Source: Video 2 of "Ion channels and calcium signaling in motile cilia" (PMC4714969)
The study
The authors patch clamp single motile cilia and cell bodies of cultured mouse brain ependymal cells, and image ciliary calcium, to ask whether calcium-permeant ion channels are present in motile cilia and whether they affect how the cilia behave.

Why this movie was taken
It illustrates the recording method. Primary ependymal cells come from Arl13B-EGFP transgenic mice, in which the EGFP fusion labels cilia; recordings were typically made at 7-14 days in culture, at room temperature, from cells with only a few cilia, because motility and many cilia per cell hinder patching. A glass patch pipette is used to approach a cilium, and suction can be applied through it. No drug treatment is stated. Single greyscale panel from a monochrome camera; the exact mix of fluorescence and transmitted light is not stated. One frame every 0.58 s, played at real speed; the printed clock runs from 0.00 to 23.20 s. Scale bar 3 µm.

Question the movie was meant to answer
How do the cilium and the pipette tip move and interact during an attempt to patch a motile cilium?

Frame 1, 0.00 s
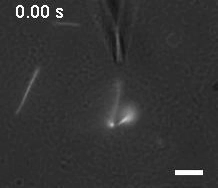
Ependymal cells line the brain ventricles, and their motile cilia move cerebrospinal fluid. In motile cilia generally, dynein motors slide the microtubule doublets of the axoneme, and anchorage at the basal body turns that sliding into bending. The ciliary membrane is continuous with the plasma membrane, but its channels can differ from those of the cell body, so the experimenters want to seal a pipette directly onto it and measure its currents. The difficulty is mechanical, because the target is only about a quarter of a micrometre wide and drives itself.

Here Arl13B-EGFP marks what are probably two cilia of one sparsely ciliated cell, since their bases sit about 0.8 µm apart. One extends nearly 5 µm toward the pipette, faint and increasingly diffuse toward its tip. The other flares into a blur a short way from its base. Both are probably beating or rising out of the focal plane; one frame cannot separate these. By contrast, two sharp, straight cilia nearby lie flat in focus and may be immotile, possibly primary cilia of neighbouring cells.

The pipette tip, only about a micrometre across, is still some 1.6 µm from the nearer ciliary tip, so there is no visible contact and no patch yet.

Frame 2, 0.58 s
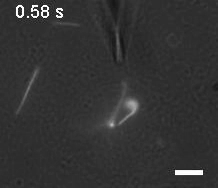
Both central cilia are moving under their own power, which settles part of what one frame could not. Their bases stay anchored while the shafts change shape, and the pipette and the two straight neighbouring cilia hold still, so neither stage drift nor a general flow explains the change. The cilium nearer the pipette has swung its tip about 0.6 µm toward its partner. That partner now shows a straight proximal segment of about 2 µm, then a sharp bend that folds its distal part back toward the first cilium.

A stiff shaft with one localized bend is what uneven dynein-driven sliding along an anchored axoneme would produce. The distal part stays blurred, probably because it rises out of focus or moves during the exposure. Ependymal cilia can complete several beats in 0.58 s, so these two poses give neither beat frequency nor stroke direction.

The pipette has not advanced, and a gap of about 2 µm remains, so it is not yet affecting the cilium by contact.

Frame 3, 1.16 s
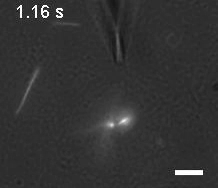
Both motile cilia have swung into new poses and now probably stand more nearly upright on the cell, pivoting about bases that stay where they were. The shaft that reached toward the pipette has left that path. A faint haze now spreads up to about 3 µm from its base on the side away from the pipette, which would fit a swing across the base, though the path between the two poses was not captured. The partner shows only a bright segment of about 1.5 µm inside a broad halo. Its Arl13B-EGFP is probably being viewed partly end-on, so the brightening need not mean more protein, and the shortening need not mean loss of cilium.

A faint streak running sideways from the first base, weakly present before, may be a third cilium, so my count of two is uncertain.

The pipette is stationary and untouched, and the cilium has moved out of its reach: without a hold on it, the target's own beat defeats alignment.

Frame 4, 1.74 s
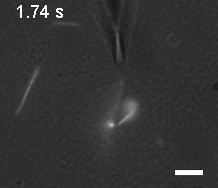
Both motile cilia have come back from their more upright poses to shapes close to those seen at 0.58 s, as repeated bending about fixed bases would produce. The first cilium again reaches toward the pipette as a faint shaft of nearly 5 µm. Its partner again shows a straight proximal segment of about 2 µm that curves into a blurred distal part. This recovery supports the reading that the partner's shortening was a change of viewing angle, with no loss of cilium or Arl13B-EGFP.

The sideways streak has faded, so it may have been a transient position of the first cilium; a third cilium is less certain. Haze persists on the far side of that base while the shaft points toward the pipette. One cilium may sweep both sides within an exposure, or another cilium may lie there.

The pipette remains still, about 1.6 µm beyond the tip. The cilium's departure was therefore temporary: its own motion brings it back into line, but not yet into contact.

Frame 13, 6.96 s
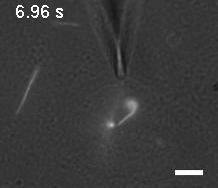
Both cilia keep beating while the experimenter brings the pipette into the first cilium's working space. The opening has advanced about 1.5 µm and has been holding still since at least 5.22 s, just beyond where that cilium's tip reaches. At 5.22 s the shaft curved up to within roughly half a micrometre of the glass, yet it was free again afterwards and is now only a faint trace toward the pipette. Contact is therefore not demonstrated, and nothing suggests a seal.

The partner folded into its compact, bright pose at 6.38 s and has now reopened into a straight 2 µm shaft with a curled end. Its bending cycle evidently continues, although sampling this sparse still gives no beat frequency.

The haze behind the first base nearly vanished when the shaft pointed clearly at the pipette, then returned as the shaft faded. That favours one cilium sweeping both sides over my earlier alternative of another cilium lying there.

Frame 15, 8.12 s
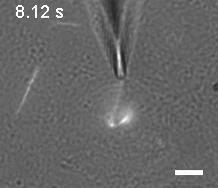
The first cilium has swung back into line with the pipette and, at full reach, now brings its tip to the opening. At 6.96 s it was only a trace. By 7.54 s a broad, faint shaft already reached almost as far, but ended about half a micrometre to one side. By 8.12 s the shaft, nearly 5 µm long, points at the opening itself. Because the pipette has not moved, the cilium closed this gap, either by its own bending or perhaps helped by suction, which cannot be seen here. A faint optical spot just beyond the glass blurs where the cilium ends, so any remaining gap is uncertain. Light touch is possible, but the diffuse shaft shows no fixed attachment. The bright line inside the pipette was there before, so it is not evidence of a captured cilium.

The partner has lost its curled end and is returning to the compact, bright pose, so its beating appears unaffected.

The haze behind the first base is gone while the shaft points at the pipette, as one sweeping cilium predicts, although the brighter background could also hide faint Arl13B-EGFP.

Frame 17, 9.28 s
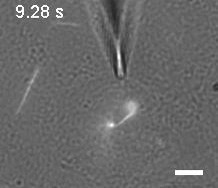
The first cilium has swung away from the pipette, so the close approach at 8.12 s did not become a capture. By 8.70 s the aligned shaft had dissolved into a trace, and at 9.28 s a faint fan of Arl13B-EGFP extends about 3 µm behind its anchored base. The pipette has not moved, and if suction was on, it did not hold the membrane against the force of the beat. At 8.70 s a sideways streak was strongest while the fan was only beginning; the streak then weakened as the fan filled in. That would fit a swing past that side, but unseen beats between frames leave the direction open.

The haze again returns as the forward shaft disappears, supporting one cilium that sweeps both sides of its base. The partner has reopened from its compact pose into a straight shaft of about 2.5 µm, and its hooked end then blurred into a rounder shape, so its bending continues.

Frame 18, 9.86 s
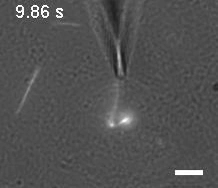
The first cilium has swung back across its base and again reaches the pipette opening, within one 0.58 s frame interval. Its Arl13B-EGFP shaft, gone at 9.28 s, now extends nearly 5 µm to within about 0.3 to 0.4 µm of the glass, while the fan behind the base has vanished. The faint end lies slightly to one side of the spot that persisted without the shaft, so this approach is probably real, not just pipette optics. The return shows that the earlier close approach did not stop the beat; contact is possible, but nothing shows a hold.

The partner has returned to its compact, bright pose, probably tilted toward the viewer again. It was compact at 8.12 s too, yet open at 0.58 and 1.74 s when the first cilium also pointed at the pipette. The two therefore probably do not beat in a fixed phase relation, unless the first cilium passes this direction twice per beat.

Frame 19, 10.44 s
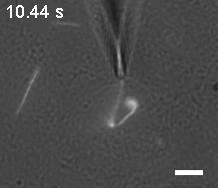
The first cilium stays directed at the pipette while its tip shifts about 0.5 µm toward its partner, bringing the faint shaft almost directly in front of the opening. The glass has not moved, so either the cilium's own bending or suction drawing in a compliant shaft could have centred it. The sideways shift shows that the tip was not pinned in its 9.86 s position. A gap of about 0.3 µm seems to remain, although the end now merges with the spot left by pipette optics, so contact or capture is still unproven.

The partner has reopened from its compact pose into a shaft of about 2.4 µm, hooked back toward the first cilium. Its change while the first cilium's direction barely differs further weakens a fixed phase relation, though unseen beats could intervene.

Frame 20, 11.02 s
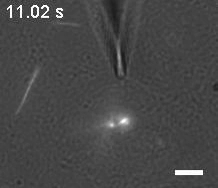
The first cilium has swung out of the pipette's mouth, so its centred position at 10.44 s was another pass of the beat, not a capture. Its shaft is gone from the gap, while faint Arl13B-EGFP spreads sideways and up to about 3 µm behind the anchored base. Any suction was too weak, or the contact too brief, to hold the membrane against dynein-driven bending. The pipette has not moved, and the small spot beyond it persists without the cilium, confirming that this spot is optical.

The partner has gone from its hooked, open shape to a bright segment of about 1.3 µm within a halo. Its length is probably projected partly end-on, with the distal part out of focus.

Both cilia are thus back near their 1.16 s poses, but they have kept different time on the way. The first cilium's sweep has recurred about every 2.6 s, while the partner's compact pose has recurred about every 1.7 s. These are strobed, not true, beat periods. Two cilia beating at one shared frequency would still show the same apparent period, whatever their offset, so the pair is probably not phase-locked.

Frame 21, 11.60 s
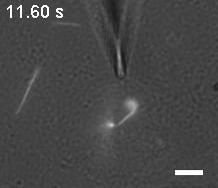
The partner cilium has swung back down into the focal plane, while the first cilium stays out of the pipette's reach. The partner's bright, compact segment has become a thin, dimmer shaft, straight for about 2.2 µm and then hooked back toward the first cilium. Spreading of Arl13B-EGFP signal along a visible length supports the earlier end-on reading of the compact pose. The sharp proximal shaft probably moved little during the exposure, whereas the blurred hook was still moving or rises out of focus; dynein-driven bending is evidently concentrated distally in this pose.

The first cilium keeps its anchored base, but its sideways streak has shortened, leaving faint haze about 3 µm behind the base and a weaker patch about 1 µm toward the pipette. It may be sweeping across the base or standing nearly upright.

The pipette has not moved and holds neither cilium; the partner's hook remains over 2 µm away. The partner changed while the first stayed away, which does not settle their phase relation.

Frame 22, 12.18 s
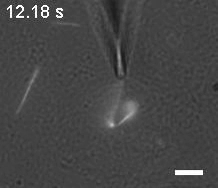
The first cilium has swung back across its base and again reaches the pipette's mouth, while the partner keeps its proximal pose and changes only distally. The haze behind the first base has gone as its faint Arl13B-EGFP shaft reappears over about 4.7 µm toward the glass, again as one cilium sweeping both sides predicts.

This time the shaft is a band about 1 µm wide, with a clearer edge on the partner's side and diffuse signal on the other. The cilium probably moved during the exposure and lingered near that edge, perhaps where its swing reverses, although defocus could also broaden it. The faint end overlaps the pipette's optical spot, so touch is possible, but a hold is not shown. The pipette has not moved.

The partner's proximal shaft remains straight for about 2.2 µm, while its hook has blurred into a broader patch. Its distal part is therefore still bending or rising out of focus, which supports bending concentrated distally in this pose.

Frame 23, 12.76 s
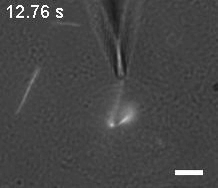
The first cilium remains lined up with the pipette's mouth, and its sweep during the exposure has narrowed. The diffuse signal on the side away from the partner has faded, leaving a slimmer Arl13B-EGFP shaft along what was the clearer edge at 12.18 s. That fits my guess that the cilium lingers at this edge, perhaps where its swing reverses. Suction or contact starting to restrain the distal end would look similar. The shaft still merges with the pipette's optical spot, and a comparable pair of aligned frames at 9.86 and 10.44 s ended in escape, so this is not yet a capture. The pipette has not moved.

The partner keeps beating: its sharp proximal segment has shortened from about 2.2 to 1.5 µm and brightened, while the distal patch has thinned into a dimmer halo. The shaft is probably tilting back toward the viewer, with its distal part leaving focus. Whatever the first cilium's contact, its neighbour's motor activity shows no visible arrest.

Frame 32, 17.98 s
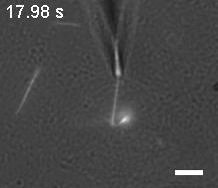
The pipette has captured the first cilium, after one more escape. At 13.34 s the shaft had swung out of the gap and the fan behind its base had returned. One interval later, at 13.92 s, its Arl13B-EGFP was a bright, sharp line of about 5 µm from the anchored base into the glass, and it stayed there in every frame through 17.98 s. The pipette did not move during capture, so the cilium came to the opening and was probably taken by suction, which is unseen. A new bright spot about 0.7 µm inside the opening is probably the distal end drawn in, perhaps folded or with membrane bunched. The shaft was thick and bulged near its base at 13.92 s, then thinner and straight by 15.08 s, as if slack was taken up. The fan never returned, confirming that it was this cilium's own sweep. The bright base spot vanished at capture, so it was probably a steep proximal shaft seen end-on.

When the pipette shifted about 0.2 µm sideways just before 17.98 s, the distal shaft followed while the base stayed fixed. Tethering at both ends suppresses visible bending, but does not show that dynein has stopped, nor can the image show an electrical seal. The partner still alternates between hooked and compact poses, so the loss of beating is local.

A fainter sideways streak still comes and goes beside the held base, so a third cilium is plausible, although the earlier, stronger streak rose with the fan and may have been partly the first cilium.

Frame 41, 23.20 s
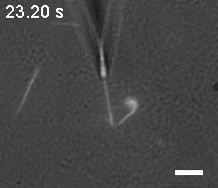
The captured cilium now follows the pipette while staying rooted in its cell, showing that the hold withstands deliberate displacement. Between 17.98 and 21.46 s the opening moved about 1.6 µm away from the partner, then stayed there through 23.20 s. The shaft pivoted with it by roughly 16° about an unmoved base. Its visible length outside the glass remained about 5 µm, so it neither slipped out nor was drawn noticeably farther in. The basal body anchorage probably resists the pull while the shaft is kept straight by tension or axonemal stiffness. Dynein activity and electrical sealing remain unseen.

The partner goes from hooked to blurred to compact and back to hooked over the last 1.74 s. Compact poses recurred every two or three frames before capture too, suggesting its rhythm is unaltered, though sparse sampling could disguise faster beats.

The sideways streak flickers while the held cilium remains in place: clear at 18.56 s, weak at 19.14 s, clear again at 20.30 and 20.88 s, and nearly gone from 21.46 s. That on-off change strengthens the case for a third, moving cilium.

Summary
Ependymal motile cilia bend from anchored bases, in general because dynein slides the doublets of the axoneme. Here two Arl13B-EGFP-labelled cilia moved, probably on one cell, while two straight neighbours stayed still. The first swung toward and away from the pipette. Its partner alternated between a hooked shape, with a straight proximal shaft, and a compact pose probably seen partly end-on. The pipette had advanced about 1.5 µm by 5.22 s. The first cilium then came to its opening at 8.12, 9.86–10.44 and 12.18–12.76 s, and each time swung clear, by 9.28, 11.02 and 13.34 s. At 13.92 s it was held, as a sharp shaft running into the glass with a new bright spot inside the opening, and it was never released. When the pipette moved about 1.8 µm sideways between 17.40 and 21.46 s, the shaft pivoted with it while its base stayed put, so the cilium was fixed at both ends. The partner kept bending to the end, so the lost motion was local. A flickering streak suggests a third cilium. Whether dynein in the held cilium stayed active is unseen.

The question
The movie answers this clearly for the mechanics and for the time of capture. The pipette mostly waits, and the cilium's own beat carries its tip to and from the opening (8.12 to 13.34 s). Approach alone does not hold it: it escapes three times. Capture falls within one frame interval, between 13.34 and 13.92 s, while the pipette is still, so the cilium was not caught by an advance of the glass. Suction cannot be seen and probably drew the tip in. The frames from 17.98 to 23.20 s confirm attachment, because the shaft follows the pipette about an unmoved base. An electrical seal cannot be judged without a current recording.

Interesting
1. The two cilia probably do not beat in lockstep. The first's sweep recurred about every 2.5 s and the partner's compact pose about every 1.6 s, and one shared frequency would give one apparent period. The partner's recurrence stayed near 1.6 s after capture, so holding one cilium may leave its neighbour's motor rhythm unaltered. Confidence is moderate. True frequencies are hidden: ependymal cilia in brain slices at room temperature beat at about 22 Hz [PMC9178357]. Imaging at 200 frames/s or more before and after capture would test both points.

2. The first cilium's bright base (0.00–13.34 s) vanishes at 13.92 s, the frame in which the shaft is pulled flat. The spot was probably a steep proximal shaft seen end-on, not a pool of Arl13B. A drop within 0.58 s is too sudden for bleaching, since the still cilia faded only about a fifth over the whole movie. Confidence is moderate to high. Focal stacks with a basal body marker would test it.

3. The partner repeatedly keeps about 2 µm of proximal shaft straight while curling distally (6.96, 12.18, 23.20 s). Stiffness or dynein activity may differ along the axoneme. Confidence is low, because projection hides depth. Fast three-dimensional tracking, with mapping of dynein isoforms, would test it.

